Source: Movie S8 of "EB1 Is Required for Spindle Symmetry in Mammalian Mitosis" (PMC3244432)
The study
The authors microinject antibodies or purified protein fragments into living NRK-52E cells (normal rat kidney epithelium, which stay flat during mitosis) and film them, to test what the microtubule plus-end protein EB1 and its partner APC do in mitosis.

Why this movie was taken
A cell was injected in prophase, before nuclear envelope breakdown, with GST-EB1-C84, a purified C-terminal piece of EB1 fused to GST and used as a dominant-negative reagent. It is an independent test of EB1 function alongside antibody injection; the matching control is a cell injected with GST alone (Movie S7). Single panel, phase contrast, grey levels only, with no fluorescent marker shown. Neighbouring cells are also in view; the injected cell is not labelled. Frames were taken every 30 s; 240 frames would be about 2 h if none were dropped. No clock or scale bar is printed.

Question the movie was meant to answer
How do the chromosomes, the cell outline and the division of a cell behave after injection of this EB1 fragment?

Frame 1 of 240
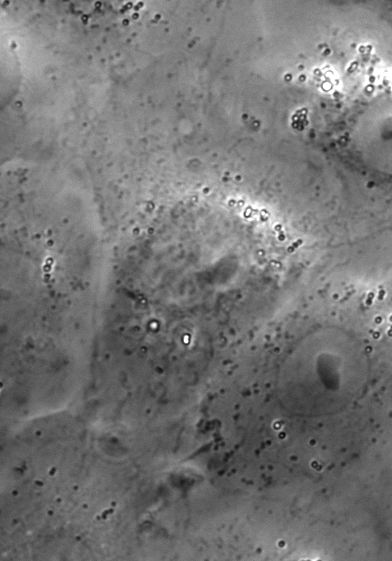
The large cell at the centre is probably the injected one, and it appears to be in prophase, condensing its chromosomes before the nuclear envelope breaks down. Its nuclear region is coarsely mottled, as expected of condensing chromatin, and still holds a dense body that is most likely a nucleolus not yet dispersed. The neighbour below it gives the interphase comparison: a smooth nucleus with a sharp envelope and one compact nucleolus. I cannot trace a complete envelope around the central nucleus, so its exact stage is uncertain. Refractile granules, probably lipid droplets and vesicles, lie along one side of this nucleus.

These kidney epithelial cells stay flat through mitosis, so phase contrast can follow the dense chromosomes without a label. Normally, spindle microtubules capture the kinetochores, align the chromosomes at a metaphase plate and separate them, and then a furrow divides the cell. EB1 rides growing microtubule ends through its N-terminal domain, while its C-terminal part dimerises and recruits partners, including APC. The injected fragment, lacking the microtubule-binding domain, could pair with endogenous EB1 or sequester its partners. The experiment asks whether alignment, anaphase, cell outline or cytokinesis then suffers. No spindle or mitotic defect is visible yet.

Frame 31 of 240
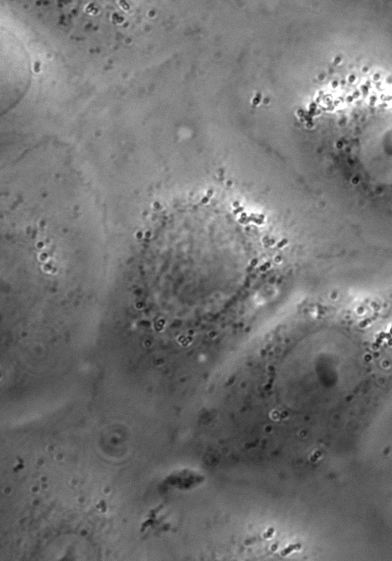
The central cell is still working through prophase, which settles the staging doubt in my first note. Its nucleus resolves into a round territory filled with coarse, thread-like chromatin inside a nearly complete margin, clearest around 10–13 minutes and still traceable along one side at 15 minutes, so the envelope is probably intact throughout. The dense nucleolus fades within the first three minutes, while the interphase neighbour keeps its own. That fits the nucleolar disassembly known to accompany mitotic entry, as Cdk1 shuts down ribosomal transcription, although a focus shift over the same minutes blurs its timing.

A pale, vacuole-like body swells beside the nucleus in the first three minutes and has largely shrunk by about ten. It could be a local response to the injection, but nothing here marks the injection site. Granules now ring the nucleus, probably because the organelles are excluded from it.

The cell stays flat and spread. EB1's role in chromosome alignment has not yet been tested: spindle microtubules generally reach kinetochores only once the envelope opens.

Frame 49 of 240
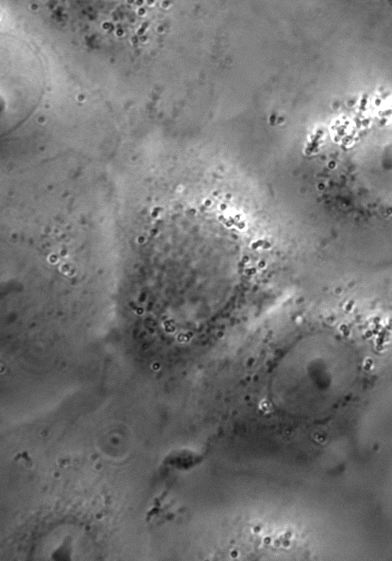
The central cell is finishing prophase and is close to opening its nuclear envelope. At about 18–23 minutes a sharp, nearly continuous margin still encloses the condensing chromatin. The chromatin coarsens from fine threads into short, separate dark bodies, as expected when condensin compacts the chromosomes. By 24 minutes the margin is hard to follow on the granule-rich upper side but can still be traced along two others, which could mark the start of lamina and pore disassembly by mitotic kinases, though focus could contribute.

The chromosomes remain scattered through the nuclear area, with no plate or directed gathering, and the granules still ring them. The cell's flanks look somewhat more sharply contrasted, perhaps from slight thickening, but it has not rounded up. Spindle microtubules are only about to gain access to kinetochores, so the scatter is normal for this stage and says nothing yet against EB1 function.

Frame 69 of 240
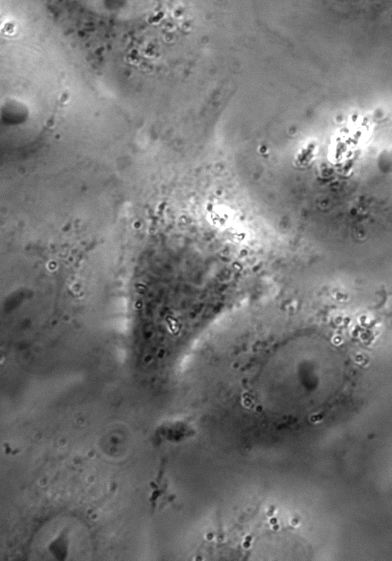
The central cell has entered prometaphase, and its body is now contracting. The last arcs of the round nuclear margin disappear at about 25–27 minutes, which dates envelope breakdown. The chromosomes then show as thick, curved arms, with a denser, irregular cluster near the middle at around 31 minutes. That cluster does not sharpen into a plate; by 34 minutes the arms are still disordered. Spindle microtubules are probably capturing kinetochores, but a few minutes after breakdown, missing alignment could be normal or an early effect of the EB1 fragment.

The outline changes more clearly from about 31 minutes. The flanks draw inward, one into a concave arc beside the interphase neighbour, while fine striations on the opposite flank look like retraction fibres. Bright halos suggest thicker edges, and granules crowd into the narrowed cytoplasm. Cortical actomyosin pulling against remaining adhesions probably drives this. A control cell injected with GST alone also draws in its edges and gains a bright halo before anaphase, roughly 12–20 minutes after its own envelope breakdown. Contraction by itself is therefore not evidence of EB1 loss, although it starts earlier here, about five minutes after breakdown.

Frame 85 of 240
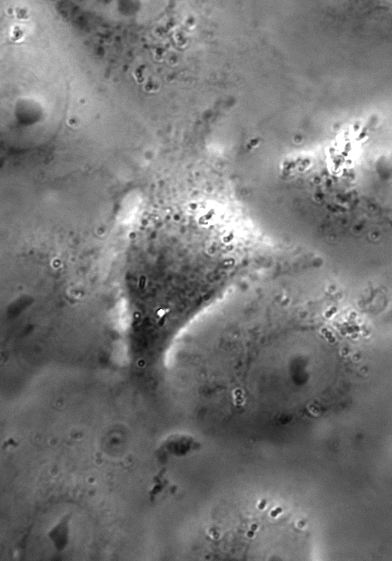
The central cell is still in prometaphase and keeps contracting, while its chromosomes remain unaligned. Between 34 and 42 minutes the concave flank beside the interphase neighbour draws further in, and fine striations crossing its bright edge from about 38 minutes look like retraction fibres. The opposite flank gains a broader halo near its upper end, as if the body were thickening. Where the cell is wedged between two neighbours, its cytoplasm thins into a narrow arm, ending in a small dark knob by about 40 minutes; a similar streak sharpens above. These are probably remnants still anchored by adhesions while cortical actomyosin pulls the rest inward, rather than new protrusions.

The chromatin stays a dark mottled mass with no plate or anaphase separation, and individual arms are harder to see, probably because the thicker body blurs them. At some 13–18 minutes after envelope breakdown, alignment is perhaps slow, but a normal prometaphase could last this long, so an EB1 effect remains unproven.

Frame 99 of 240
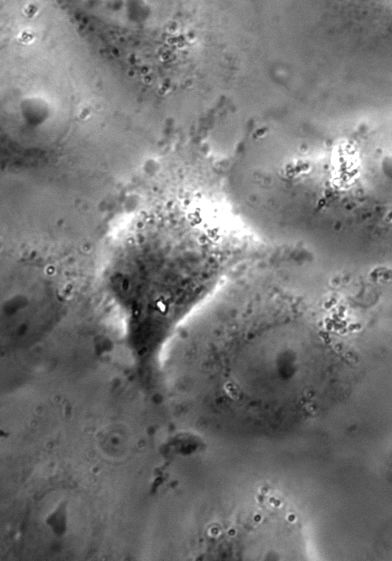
The central cell is drawing its contents into a thicker, rounder body, and its cortex is starting to bleb. Between about 43 and 47 minutes the flank away from the interphase neighbour, nearly straight before, bulges into a convex shoulder, and below it the body tapers into a narrowing tail. Cortical tension probably squeezes cytoplasm out of the tail into this shoulder while adhesions still hold the tip. From about 44–46 minutes dark, rounded knobs appear along the upper margin and beyond the tail. Those on the upper margin change shape and place within about a minute, and frame-to-frame change there becomes roughly double that of early prometaphase. This favours small blebs, where cortical pressure lifts weakly anchored membrane. The steadier side arm, which grows more beaded, looks more like cytoplasm on retraction fibres. Retraction is uneven: a thin, granular sheet still spreads above the body.

I see no plate, anaphase separation or furrow, but the thick, granule-filled body now hides the chromosomes, so I cannot tell misalignment from poor visibility. At some 20–25 minutes after envelope breakdown, the absence of anaphase is not abnormal. The neighbours remain spread. I see no such knobs on the GST control before its anaphase, so the blebbing may matter more than the contraction.

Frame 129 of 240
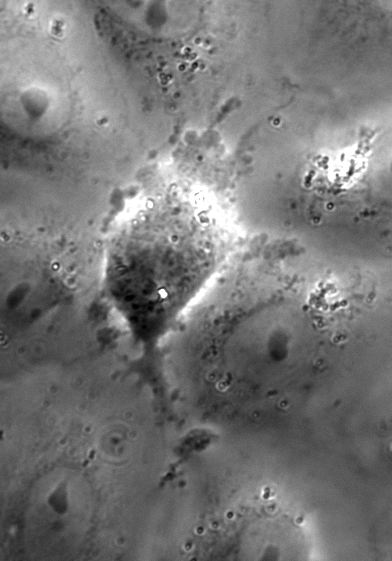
The central cell is still gathering cytoplasm into a compact body, now more slowly and mostly by draining its tail. Between about 49 and 64 minutes the thick part of the tail empties upward, leaving a thin, branched strand, and the once concave flank beside the interphase neighbour straightens into a diamond-shaped outline. Cortical actomyosin tension probably drives this while the strand stays anchored by adhesions. The thin sheet above also withdraws in part. Rounded knobs along the shoulder and upper margin keep reshaping from minute to minute, as blebs would, while the side arm grows thicker and more beaded and lasts.

I see no plate, anaphase separation or furrow some 37–40 minutes after envelope breakdown. That alone does not show a delay: a GST-injected control entered anaphase about half an hour after breakdown, but a cell injected with a control antibody took at least about 40 minutes. The granule-filled body still hides the chromosomes, so the spindle checkpoint could be waiting on poor attachments, or alignment could be proceeding unseen.

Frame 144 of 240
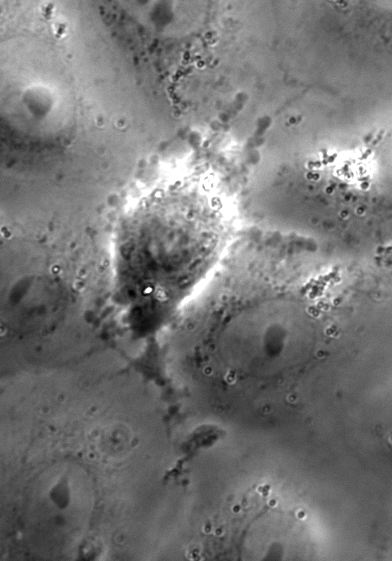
The central cell is probably just starting anaphase while its cortex blebs more actively. Between about 64 and 70 minutes, smooth rounded knobs appear, shift and vanish within a minute or two, both along the upper margin and beside the interphase neighbour. Actomyosin pressure probably lifts weakly anchored membrane, which then retracts. A few round bodies farther out could be drifting fragments. The longer-lived beads, including the side arm, still look like cytoplasm on retraction fibres.

The body's lower end becomes blunter as the thin sheet above draws in further and the tail thins into a beaded strand, so rounding continues slowly. At about 71–72 minutes a paler zone crossed by lengthwise strands opens inside the dark chromatin, with a darker band gathering on its tailward side. This is most likely sister chromatids beginning to part, because the strands run along the cell's long axis, though focus could contribute. I could not resolve a tight metaphase plate before it, so how well the chromosomes were aligned is unknown.

About 45 minutes have passed since envelope breakdown, longer than in the GST control but similar to a control-antibody cell. The blebbing, in contrast, is absent from both control cells at this stage.

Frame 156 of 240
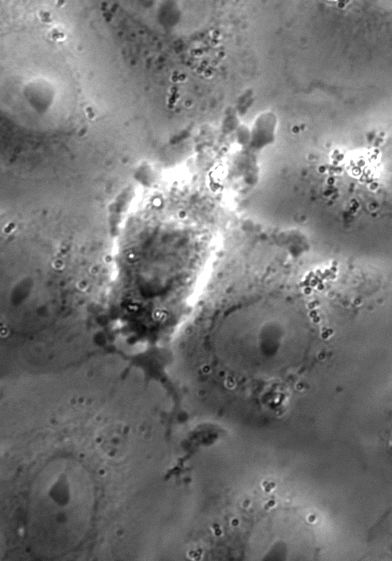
The central cell is in anaphase, so its spindle checkpoint has been satisfied or bypassed. Between about 72 and 75 minutes the chromatin resolves into two groups, with strands in the paler gap between them. The tailward group condenses into a crescent, its ends bent toward the gap; the opposite group is looser, a row of parallel dark rods lying lengthwise that look like chromosome arms. That arrangement fits kinetochores leading poleward with arms trailing, probably after separase cut cohesin. The gap strands could be long arms, lagging chromatin or spindle fibres.

The separation is lopsided. Between 73 and 78 minutes the crescent travels tailward by about a fifth of the original nuclear width, while the opposite group makes no poleward progress and even drifts the same way, about half as far. The whole spindle may be sliding tailward as it elongates, perhaps because its two ends are anchored or pulled unequally. In the paper's movie legends, control cells separate their chromosomes symmetrically and a cell injected with EB1 antibody does not, so this asymmetry is the first chromosome behaviour here that points to EB1.

The body narrows and its flanks become more parallel, but no furrow is visible. Blebs persist, and one beyond the upper end swells markedly by 78 minutes, perhaps from cortical pressure.

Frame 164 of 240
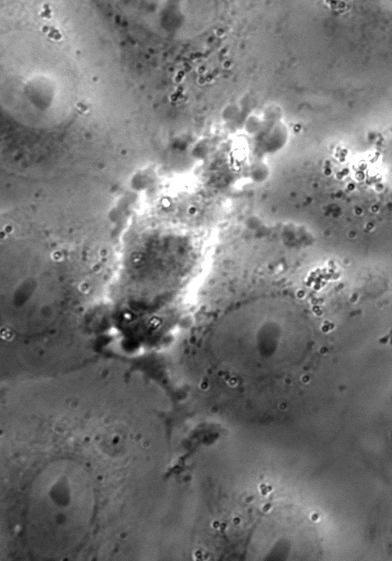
The central cell is continuing anaphase, with its two chromosome groups moving further apart. From 78 to about 80 minutes the tailward crescent moves toward the tail and flattens, and by 82 minutes it lies against the granules there. The opposite group barely moves and remains a broad dark mass with a knobbly outer edge, so most of the visible separation comes from one side. Kinetochore-fibre shortening and spindle elongation could both contribute, but I cannot see the poles to separate them. The strands in the gap fade, which argues against a persistent thick chromatin bridge, although thin lagging chromatin could be hidden.

Blebbing now concentrates toward both ends: a cluster of rounded blebs expands beyond the upper end, refractile granules shift toward it, and the tailward end becomes blunter with new knobs. Polar blebs in other cells relieve cortical pressure as the equator contracts, and that may be happening here. The flanks show no convincing furrow yet, so cytokinesis is still untested.

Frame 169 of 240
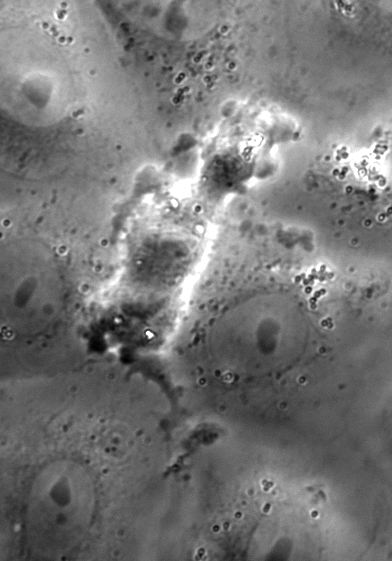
The central cell remains in anaphase, but its chromosome groups have nearly stopped separating while its cortex keeps deforming. From 82 to 84.5 minutes the tailward group stays against the end granules and the broader dark mass hardly shifts, so the gap changes little. The spindle may have reached its limit, but this mass is so broad and persistent that it may also include spindle material or poorly separated chromatin.

The clearest change is at the end opposite the tail, where granular cytoplasm gathers into a darker, rounder lobe by about 84 minutes, behind a one-sided notch. Cortical tension probably drives cytoplasm into this weaker region, as in polar blebbing elsewhere. Both visible chromatin groups lie on the same side of the notch, so it is unlikely to be a correctly placed furrow. Blebs keep changing along the shoulder and both ends. I see no convincing ingression between the groups, so cytokinesis remains unproven.

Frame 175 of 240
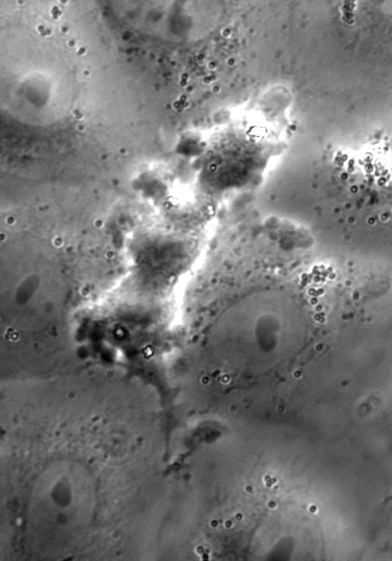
The central cell is still in late anaphase and keeps pushing cytoplasm into the lobe opposite the tail, while the first hint of narrowing appears between its chromosome groups. From 84 to 87 minutes the lobe's dark granular core broadens, and blebs around it appear and vanish from one 30-second frame to the next, one swelling at the tip near 86 minutes. Actomyosin pressure probably keeps driving cytoplasm there through weakly anchored cortex.

The tailward chromosomes stay as a flattened bar against the end granules, and the broader mass hardly moves, so poleward separation has probably ended. The flanks between them bend slightly inward, which could be early RhoA-driven furrowing at the spindle midzone. However, the change is small and could simply reflect the swollen ends.

The waist below the lobe persists but still lies outside the gap between the chromosome groups. The broad mass occupies the place where parallel chromosome arms showed earlier in anaphase, so it probably still contains the second group, but it is now too diffuse to judge how cleanly the chromosomes segregated.

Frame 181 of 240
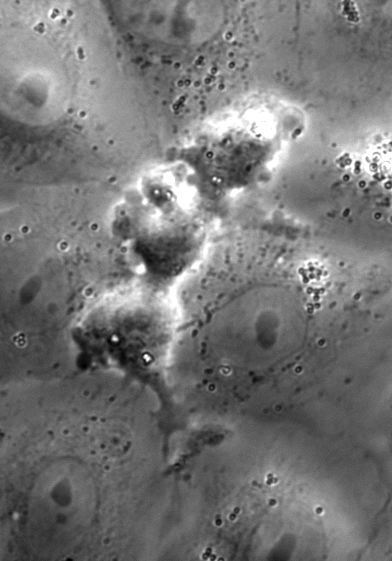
The central cell now appears to be starting cytokinesis, because the slight narrowing of my last note has become a two-sided constriction between the tailward chromosomes and the broad mass. From about 88.5 minutes the flank away from the interphase neighbour folds into a notch, and by 90 minutes the opposite flank bends in to meet it. Such persistent ingression fits an actomyosin ring activated by RhoA at the spindle midzone, more than swollen ends alone. The tailward half rounds up, with fewer separate knobs at its end.

The furrow comes about 16–17 minutes after the chromosomes began to part, against roughly 5–10 minutes in the GST and control-antibody cells. In sea urchin eggs, blocking EB1 by antibody or a dominant-negative truncation delayed furrowing, and in fly cells EB1 loss weakened RhoA activation at cortical sites (PMC6398982). A similar effect is possible here, but it is one cell.

The broad mass darkens and tapers toward the constriction, so compressed cytoplasm or midzone material may be adding to its chromatin. The waist below the opposite lobe also deepens, giving the cell three compartments, while blebs still come and go there. Because that waist does not lie between the chromosome groups, it is probably cortical instability. Neither constriction has closed.

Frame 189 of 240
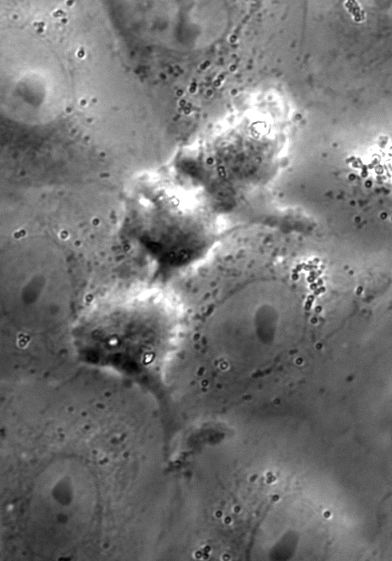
The central cell is continuing cytokinesis: its constriction, two-sided at 90 minutes, has narrowed by 94 minutes to a thin dark stalk between the rounded tailward half and the tapering middle compartment. This persistent narrowing strengthens the case that it is the true cleavage site, where an actomyosin ring is probably compressing the spindle midzone. Material still spans the stalk, so abscission cannot be claimed.

Cortical activity is easing unevenly. The tailward knobs, prominent until about 92 minutes, merge into a smoother margin, and a fine fringe borders that half, perhaps ruffling or early re-spreading as mitotic cortical tension falls. Blebs still change around the opposite lobe.

The broad mass sharpens into a dark wedge pressed against the stalk, and granules appear within or over it. The wedge is probably compacted cytoplasm around the second chromosome group, which earlier in anaphase lay in this part of the cell. The other waist persists without clearly closing, so the cell remains in three compartments. The chromosomes themselves are not resolved in any of them, so whether segregation was equal remains unknown.

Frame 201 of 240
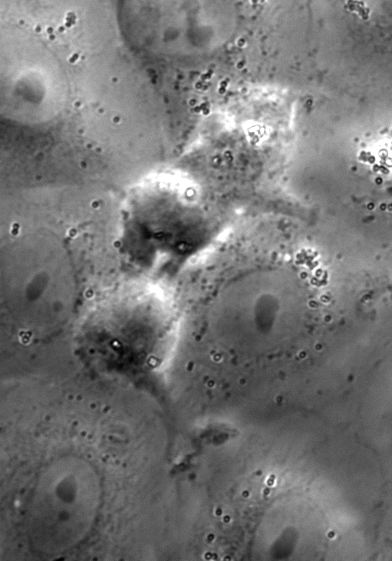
The central cell is still in late cytokinesis, but its cortex is relaxing and it is beginning to re-spread, unevenly. From 94 to 100 minutes the lobe farthest from the tail changes most: its dark granular core fades as the cytoplasm thins, its bright blebs subside after a brief swelling near 99 minutes, and its margin fans out into a flatter sheet. Falling Cdk1 activity probably lowers cortical tension and lets adhesions rebuild. The tailward half also loses its knobs and gains a smoother flank.

The waist below the lobe broadens rather than closing, supporting cortical instability there. The lobe and middle compartment are therefore probably one daughter, and the tailward half the other. Between them, dark strands still bridge the true furrow, beside a bright cleft that opens from about 96 minutes, so abscission is not shown.

The middle compartment stays thick and dark, and I see no re-formed nucleus in either half, so equal segregation remains unproven.

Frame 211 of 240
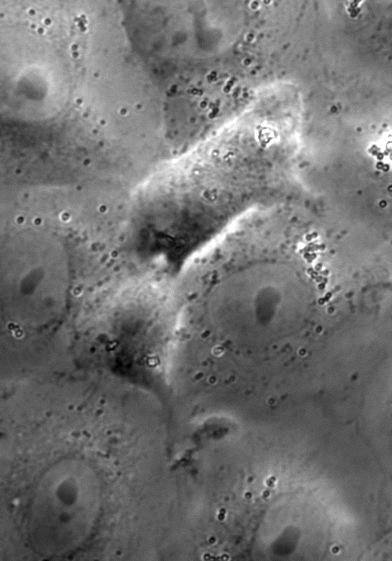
The central cell is leaving mitosis, and the daughter opposite the tail is re-spreading as one continuous cell. Between 100 and about 102.5 minutes its false waist opens out: the bright crest over the thick middle compartment fades as that compartment flattens, and its margin straightens into line with the lobe. This supports the lobe and middle compartment being one daughter, and the waist being a cortical instability rather than a second furrow. Cortical myosin tension is probably falling while adhesions rebuild. Its far tip still works actively, with a rounded fold appearing near 104 minutes and flattening by 105, more like ruffling than the earlier blebs.

The tailward daughter also loses its bright halo and thins, though its tail stays anchored. A short dark strand still joins the daughters beside the interphase neighbour, so abscission is not shown. The cytoplasm on the furrow side remains dark, and no nuclear outline is distinct in either daughter, leaving chromosome segregation unresolved.

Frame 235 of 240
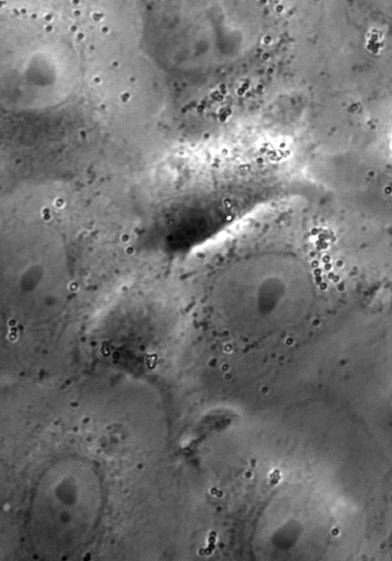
The two daughters are separating as distinct, re-spreading cells, so this cell has completed furrowing. Between 105 and about 112 minutes the dark strand and bright cleft between them disappear. From 113 minutes the upper daughter's furrow-side tip carries only short fine fibres, probably retraction fibres left as it pulls away. A thin midbody bridge could be invisible here, so abscission remains unproven.

The upper daughter's sharp crest and far tip soften into a mottled, thinner margin, while an extension persists along the interphase neighbour. A dark flap beside its furrow tip, conspicuous by 109 minutes, has largely gone by 117, so edge activity continues without the earlier blebbing. Falling cortical tension and renewed adhesion probably drive this. The tailward daughter flattens and fades but keeps its tail.

The upper daughter's furrow side stays thick and dark. A vague rounded zone in the tailward daughter might be a re-forming nucleus, but neither daughter shows a clear envelope or nucleolus, so equal segregation remains unknown.

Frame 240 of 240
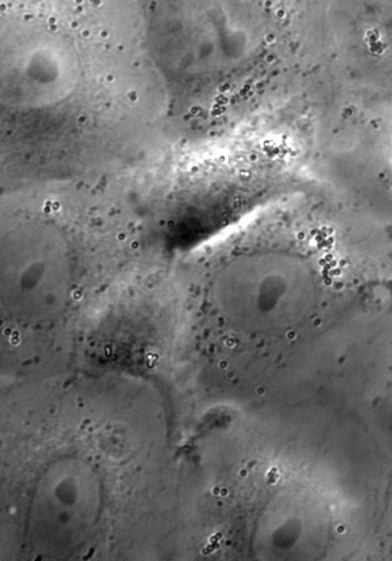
The two daughters change little in these last two and a half minutes: they stay apart and keep flattening slowly, as expected while cortical tension falls and adhesions rebuild after mitosis. The tailward daughter's bright flank softens further and its tail stays anchored. The upper daughter keeps its steep edge along the interphase neighbour and its thick, dark furrow side. The fine fibres at its furrow tip flicker and are harder to follow by 120 minutes. Granules in both daughters shift only slightly. Neither daughter shows a clear nuclear envelope or nucleolus, although thickness could hide one.

Overall, this cell contracted, blebbed from about 45 minutes, began anaphase some 45 minutes after envelope breakdown with lopsided chromosome movement, and furrowed about 17 minutes later. Control cells injected with GST or a control antibody also contract, and their time to anaphase spans this cell's, so neither feature singles out EB1. They do not bleb, and their legends describe symmetrical separation, so blebbing and asymmetric anaphase are the likelier effects of the fragment. Chromosome alignment, equal segregation and abscission remain unresolved.

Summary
Mitosis couples chromosome movement by spindle microtubules to a cortex of actomyosin that shapes the cell and cleaves it. The central cell, presumably the injected one, condensed its chromosomes in a flat prophase nucleus. Its envelope broke down at about 25–27 minutes. From about 31 minutes its body contracted, leaving retraction fibres, a tail and a side arm anchored by adhesions; cortical tension is the likely driver. Blebs appeared from about 45 minutes and surged during anaphase. The thickened, granule-filled body hid the chromosomes, and I never resolved a tight metaphase plate.

Two chromosome groups began to part at 71–72 minutes and separated until about 82–84. The tailward group did nearly all the outward moving, while the other drifted the same way, toward the tail. Constriction between them became convincing at 88–90 minutes and narrowed to a stalk by 94, while a second waist persisted nearer the opposite lobe. That waist opened out by about 102 minutes, leaving two daughters that flattened and re-spread to the end. Interphase neighbours stayed flat throughout.

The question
Largely for outline and division, partly for chromosomes. The outline contracts (from frame 61) and blebs (from about frame 89, strongest at frames 150–185), and the cell still furrows into two (frames 177–225). Cells injected with GST or control antibody also contract before anaphase but do not bleb, whereas a cell injected with EB1 antibody does.

Anaphase begins about 45 minutes after envelope breakdown (frames 142–146). The GST control took about half an hour and the control-antibody cell at least about 40 minutes, so no mitotic delay is shown. The furrow follows anaphase onset by about 16–17 minutes, against roughly 5–10 in those controls.

Prometaphase arms are disordered (frames 55–69), but thickness then obscures them, so poor alignment cannot be proved. Anaphase is asymmetric (frames 146–168), unlike the symmetrical separation described for the controls. Equal segregation and abscission are not shown. One unlabelled cell cannot set rates; more injected cells are needed.

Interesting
1. Blebbing starts about 26 minutes before anaphase and is not confined to the poles. In other mammalian cells, astral microtubules deliver CLIP170, which disables a cortical formin and restricts blebs to the poles in anaphase (PMC8065111). EB1 loss might disturb such microtubule-borne signals to the cortex, or release RhoA activators such as GEF-H1. The blebbing is clear; its cause is a guess. Image cortical actin and active RhoA, and inhibit Rho kinase.

2. A second waist forms away from the gap between the chromosome groups, then relaxes, and the true furrow comes late. In fly cells EB1 is needed for plus-end delivery of centralspindlin and cortical RhoA activation, and blocking EB1 delayed furrowing in sea urchin eggs (PMC6398982). Poorly focused furrow signals could explain both; so could an oscillating cortex. I am confident of the waist and its relaxation, less of its nature. Image anillin, active RhoA and midzone microtubules.

3. Both chromosome groups shift toward the tail while they separate, as if the spindle slides within the cell. Weak astral anchorage at one pole, or cytoplasm pushed into the opposite lobe, could do this. I am fairly confident of the movement, though a tilted spindle could exaggerate it. Film histone, centrosome and lamin markers, and count chromosomes in each daughter.

